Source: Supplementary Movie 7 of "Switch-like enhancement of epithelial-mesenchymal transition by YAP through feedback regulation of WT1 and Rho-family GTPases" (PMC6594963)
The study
The authors grow sheets of MDCK cells (dog kidney epithelial line) inside a stencil, lift the stencil so that the sheet can expand into empty space, and test how a surface of nanoscale parallel ridges (NRA, mimicking aligned matrix fibres; 800 nm wide, 800 nm apart) and particular genes affect the sheet.

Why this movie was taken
To test the transcription regulator WT1 in sheets with and without an antibody that blocks the cell-cell adhesion protein E-cadherin. All panels are on NRA, probably collagen-coated. Phase-contrast, no fluorescent marker. Four panels: top row control cells, bottom row WT1 knockdown (siRNA); left column no antibody, right column E-cadherin blocking antibody ("E-cadherin inhibition"). At the start the sheet is in the lower part of each panel and open space above. The dashed lines and the asterisk are not explained; the lines probably mark the starting edge. Printed clock 20 to 360 min, 18 frames, so about 20 min apart. Scale bar 100 µm. Brightness differs between panels.

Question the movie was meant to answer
How do the sheet edge and the cells in and near it behave over 6 h in each of the four conditions, and do the conditions differ?

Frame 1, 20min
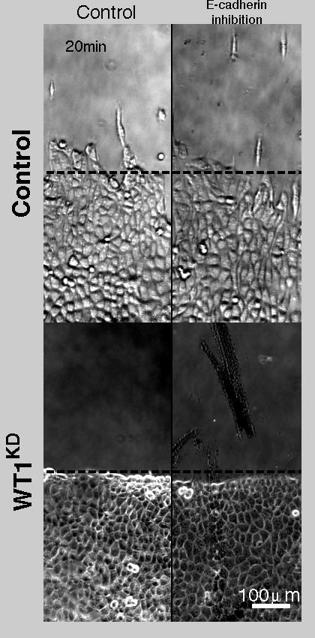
These MDCK cells form an epithelium, in which E-cadherin joins neighbours and couples their actin cortices, so pulling by edge cells is passed back through the sheet. Once the stencil is lifted, edge cells crawl into the free space using lamellipodia and integrin grips on the substrate. In other cells, ridges like these align adhesions and actin and favour movement along the ridge axis. WT1 can support epithelial or mesenchymal behaviour depending on tissue, including by regulating E-cadherin. The experiment asks whether sheet edges need WT1 to loosen and send cells out, and whether blocking E-cadherin can substitute for it.

The control sheets already have irregular fronts. Without antibody, edge cells project past the dashed line, one drawn into a long spindle pointing away from the sheet. With antibody, elongated cells lie within the front and separate spindles sit ahead of it. Their shared orientation suggests ridges running roughly perpendicular to the edge. A few isolated cells lie ahead of both control sheets, but one frame cannot show whether they migrated there or were left behind by the stencil.

Both WT1-knockdown sheets remain compact mosaics of polygonal cells with nearly straight, bright margins and no obvious cells ahead, consistent with strong cohesion, weak protrusion or a less advanced start. The antibody has not visibly loosened the knockdown sheet; the dark streaks ahead of it are probably substrate marks.

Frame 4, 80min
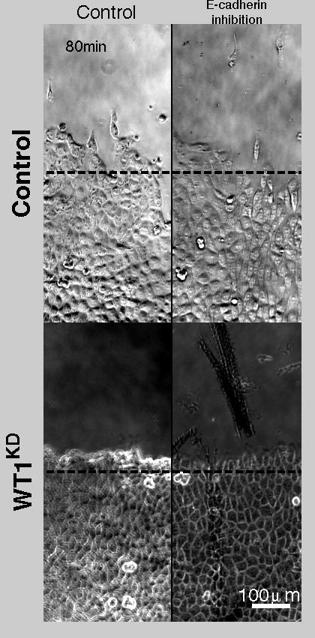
The WT1-knockdown sheets are now advancing as continuous fronts, so a strong block on protrusion is unlikely and their straight start partly reflected an early stage. Without antibody, the knockdown edge covers roughly 50 to 60 µm in the hour, fastest in the first 20 min. It stays a nearly unbroken band with no escaping cells, as expected if junctions keep edge cells abreast while they crawl. With antibody, the bright margin is lost as edge cells probably flatten and spread. The front becomes a comb of narrow, parallel extensions, and cells behind lengthen the same way, which suggests guidance by the ridges. No cell has clearly detached, so cohesion persists, perhaps through incomplete blocking or other junctions.

The control sheets gain less ground, about 40 µm at their advancing stretches, and remain uneven. Without antibody, the long spindle shortens into a teardrop while a neighbour becomes pointed, so edge cells extend and retract individually. With antibody, flattened, hard-to-see cells make the advance, while the elongated spindle just ahead barely moves: elongation alone is not producing fast migration.

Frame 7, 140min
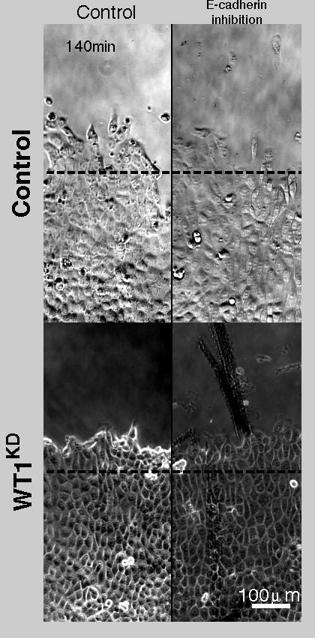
The WT1-knockdown sheets keep moving as connected tissues. Without antibody, the front now bends into lobes: its leading parts gain about 50 µm in the hour and lagging stretches about half that, while one pointed cell projects yet stays attached. Some edge cells are therefore probably pulling harder, with junctions restraining them. The sharp outlines behind mostly reflect better focus, not new junctions.

With antibody, the knockdown front advances about 60 µm. Its comb fills with elongated, touching cells, and a rounded cell riding near the starting line is carried forward about 35 µm, so tissue behind the edge is moving too. Blocking E-cadherin has not scattered this sheet. The small round bodies ahead appear without a visible path from the edge, so I would not count them as escapees.

Control fronts advance more slowly. Without antibody, an isolated spindle rounds up, and the teardrop cells and the edge beside them gain only 20 to 35 µm. With antibody, the flattened edge cells keep their pace of about 40 µm an hour. An elongated edge cell also moves out beside the near-stationary spindle, with paler cells apparently following it from the front, so it probably leads a short file and has not been released.

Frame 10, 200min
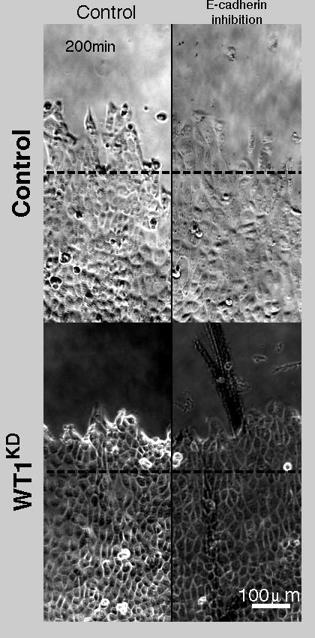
The control edge without antibody has picked up: the teardrop cells and clustered neighbours move out about 40 to 50 µm, with files of cells behind them and gaps between, so the front becomes a set of fingers. With antibody, there is no such change of pace. Flattened edge cells again gain about 45 µm, and the elongated cell that left the front last hour moves as far at the head of its file, while the first spindle beside it shifts less than 10 µm. Cells of similar shape thus differ in whether they advance, so alignment alone does not set speed.

The WT1-knockdown sheets remain joined. Without antibody, the pointed cell rounds within 20 min and rejoins its lobe, which then advances by about 40 µm. Beside it, cells stretch in a line behind a newly projecting edge. Rounded cells riding on the sheet move about 30 µm near the starting line, 20 µm deeper and almost none deepest. Motion therefore fades with depth, consistent with tension passing through junctions, though follower cells may also crawl.

With antibody, the knockdown front still gains up to 50 µm, lagging near the dark streak, probably a local substrate obstacle. Still no clear scattering.

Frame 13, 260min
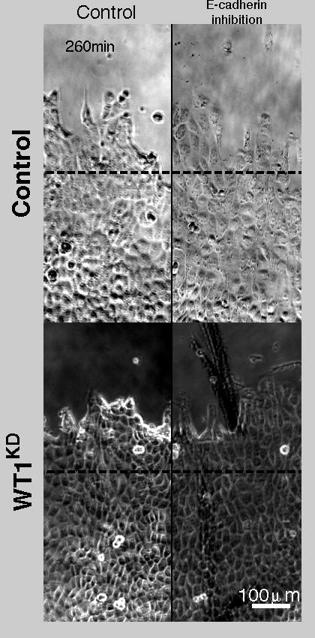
The WT1-knockdown sheet without antibody is now moving further back. Rounded cells riding in mid-sheet advance about 35 µm, against 20 µm in the previous hour, matching those near the starting line, and the deepest shift roughly 10 µm. This supports tension or space spreading rearward from the edge. Its lobes gain 30 to 45 µm while one trough stays almost in place, so the front grows more uneven but stays joined.

With antibody, the knockdown front gains about 60 µm on its freer side. Beside the dark obstacle, the cell bodies stall while narrow extensions reach forward with concave margins between them, probably edges held taut between gripping points. A rider behind that stretch moves about 25 µm, against 45 µm behind the freer front, again suggesting local coupling.

Control fingers keep lengthening, by 30 to 40 µm without antibody and 40 to 55 µm with it. Without antibody, gaps open between the finger cells, and the pointed cell draws out a long tip that reaches about 50 µm further, apparently still linked to cells behind. Movement spreads rearward here too: cells 250 to 300 µm behind the line advance 15 to 20 µm, against 5 to 12 µm the hour before. With antibody, narrow files advance alongside flattened cells, but tissue at that depth moves only 2 to 6 µm.

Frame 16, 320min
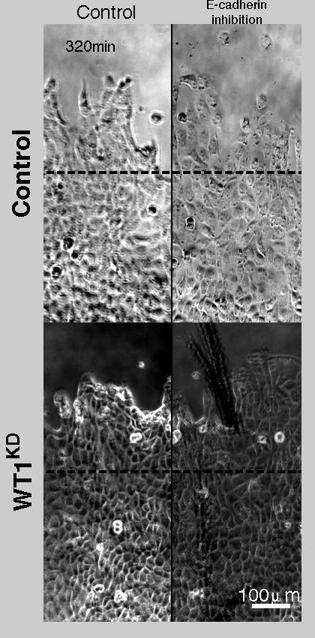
The forward motion of the WT1-knockdown sheet without antibody is now strong even in its deepest visible rows. Rounded cells riding there shift about 25 µm, against 10 µm in the previous hour, while mid-sheet riders move about 40 µm, slightly more than those near the edge. This strengthens the case for rearward spread of tension or freed space through cohesive tissue, with followers probably crawling too. Lobes gain about 40 µm and the main trough nearly as much, without detachment.

With antibody, the knockdown sheet also stays joined, but its riders move 35 to 40 µm near the edge and only about 10 µm in the deepest part. Beside the obstacle, the stalled margin advances about 25 µm and fills in between the extensions. Newly rounded cells here could be dividing or being extruded.

Control fingers gain 30 to 40 µm without antibody and about 50 µm with it. Behind them, cells without antibody follow by about 20 µm even 300 µm back, whereas with antibody this fades from about 20 µm near the line to 5 µm or less at that depth. Antibody treatment thus goes with weaker deep movement in both genotypes. With antibody, two adjacent cells now lead one finger, joined to the cells behind by only a thin contact.

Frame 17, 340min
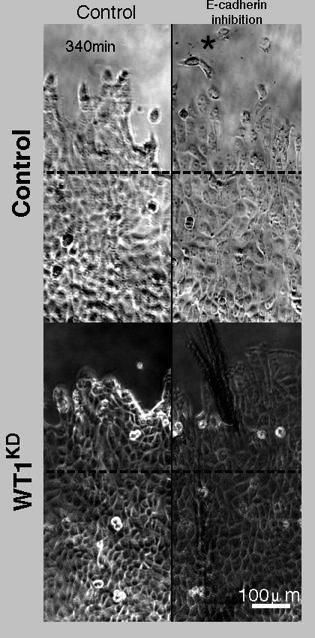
Two leading cells of the control sheet treated with E-cadherin antibody now pull away from their finger, still touching each other. They gain about 40 to 45 µm in 20 min, nearly what fingers covered in an hour, while the next cell moves about 20 µm, and a gap of roughly 20 µm opens with no visible link across it. The new asterisk probably marks this pair. Their contact with the file has probably failed or thinned to a strand too fine to see, easing the rearward drag, with some elastic recoil possible. The front cell lies nearly across the presumed ridge axis and its partner obliquely, so the ridges do not strictly dictate orientation.

Without antibody, control finger tips gain up to 20 µm, still linked, and the pointed cell pulls in its long tip and broadens.

The WT1-knockdown sheets stay joined. Without antibody, a lobe spreads a broad, thin lamella forward about 15 µm while its trough barely moves and its flanks straighten, suggesting a taut shared margin. With antibody, the freer front gains about 20 µm and riders about 15 µm. Blocking E-cadherin still releases no knockdown cell.

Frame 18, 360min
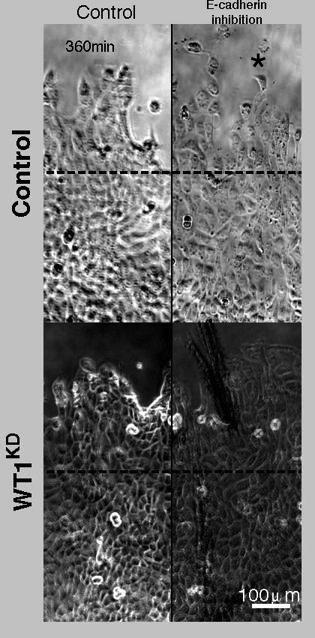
The leading cells of the antibody-treated control sheet are now loosely connected. The pair that moved ahead at 340 min has drawn apart, the front cell about 45 µm further out and joined to its partner by a thin strand. The partner now touches or nearly touches the next cell of the file through a tapered end, so a fine link may have persisted, or contact has been remade as the file moved up. Weakened junctions probably stretch into tethers as leaders outrun followers. The asterisk now marks a second leader, about 25 µm further on and still trailing a thin tail.

Without antibody, control fingers stay attached, and the pointed cell creeps forward about 10 µm with a blunter tip, without redrawing its long process.

The WT1-knockdown sheets still lose no cell. Without antibody, a leading lobe gains 20 to 25 µm and its trough 10 µm, while a side lobe narrows at its base. With antibody, riders move 10 to 20 µm near the edge and hardly at all deeper.

Over 6 h, the antibody-treated control leaders loosen, but blocking E-cadherin does not restore dispersal after knockdown. This suggests WT1 does more than weaken E-cadherin adhesion, though incomplete blocking and differences between fields remain possible.

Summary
Edge MDCK cells pull on the ridged substrate while junctions hold them to their neighbours, so the balance between traction and adhesion probably decides whether leaders tow the sheet or leave it. Control fronts are irregular from 20 min. Without antibody the front slows to 20 to 35 µm an hour by 140 min, then speeds up as files of cells become fingers, which stay attached to 360 min. With antibody, flattened edge cells advance steadily at about 40 µm an hour. At 340 to 360 min leaders outrun followers, trailing thin strands, although complete separation is not certain.

WT1-knockdown sheets start compact and straight-edged but advance throughout. Without antibody the front bends into lobes by 140 min, its leading parts reaching roughly 280 µm from the starting line by 360 min. Movement spreads rearward, reaching the deepest visible rows between 260 and 320 min. With antibody, the front forms a comb of extensions by 80 min, then refills and advances over 300 µm on its freer side, stalling at an obstacle. Neither knockdown sheet visibly loses a cell.

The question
Partly. The conditions differ in how edges advance: attached fingers in controls (200 to 360 min), loosely tethered leaders in antibody-treated controls (340 and 360 min), and joined fronts in both knockdown sheets (140 to 360 min). Blocking E-cadherin does not visibly restore dispersal after knockdown, suggesting that WT1 does more than lower E-cadherin adhesion. In prostate cancer cells WT1 represses E-cadherin and its silencing can slow migration (PMC3568020), but E-cadherin was not measured here. The movie cannot establish the mechanism: it shows one field per condition and no measure of antibody blockade or knockdown. Controls began more uneven, with isolated cells already ahead (20 min), and an obstacle disturbs one knockdown front. In another control pair from the same study (Supplementary Movie 6), sheets that start nearly straight also advance about 250 to 300 µm as joined fronts, and the antibody-treated one shows no obvious release by 360 min. Starting edge and variation between fields could therefore explain part of the difference. Weaker contrast in the antibody-treated knockdown sheet could also hide thin gaps.

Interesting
First, knockdown fronts cover at least as much ground as control fingers, so WT1 may be needed for leader individuality more than for crawling. Confidence is low to moderate, because the starting edges differ and other control sheets also advance as joined fronts. Matched starts, replicate tracking and a WT1 rescue would test it.

Second, deep tissue moves less with antibody in both genotypes. From 260 to 320 min, cells about 300 µm behind the line advance about 20 µm in controls and 28 µm after knockdown without antibody, but only about 5 µm in either with it, although the fronts keep moving. E-cadherin may therefore carry tension rearward even where blocking it does not scatter cells. Confidence is low to moderate, since each condition is one field, the obstacle may shield part of one sheet, and followers may crawl for themselves. Velocity mapping with monolayer stress microscopy, plus α-catenin depletion, would test it.

Third, a pointed control cell without antibody draws out a long tip from 140 to 320 min, then pulls it in at 340 min and stays attached, whereas antibody-treated leaders trail strands. These could be restrained and partly successful escapes in the same tug-of-war. Confidence is low. Labelled E-cadherin and actin, with laser cutting of the link, would show whether adhesion limits release.

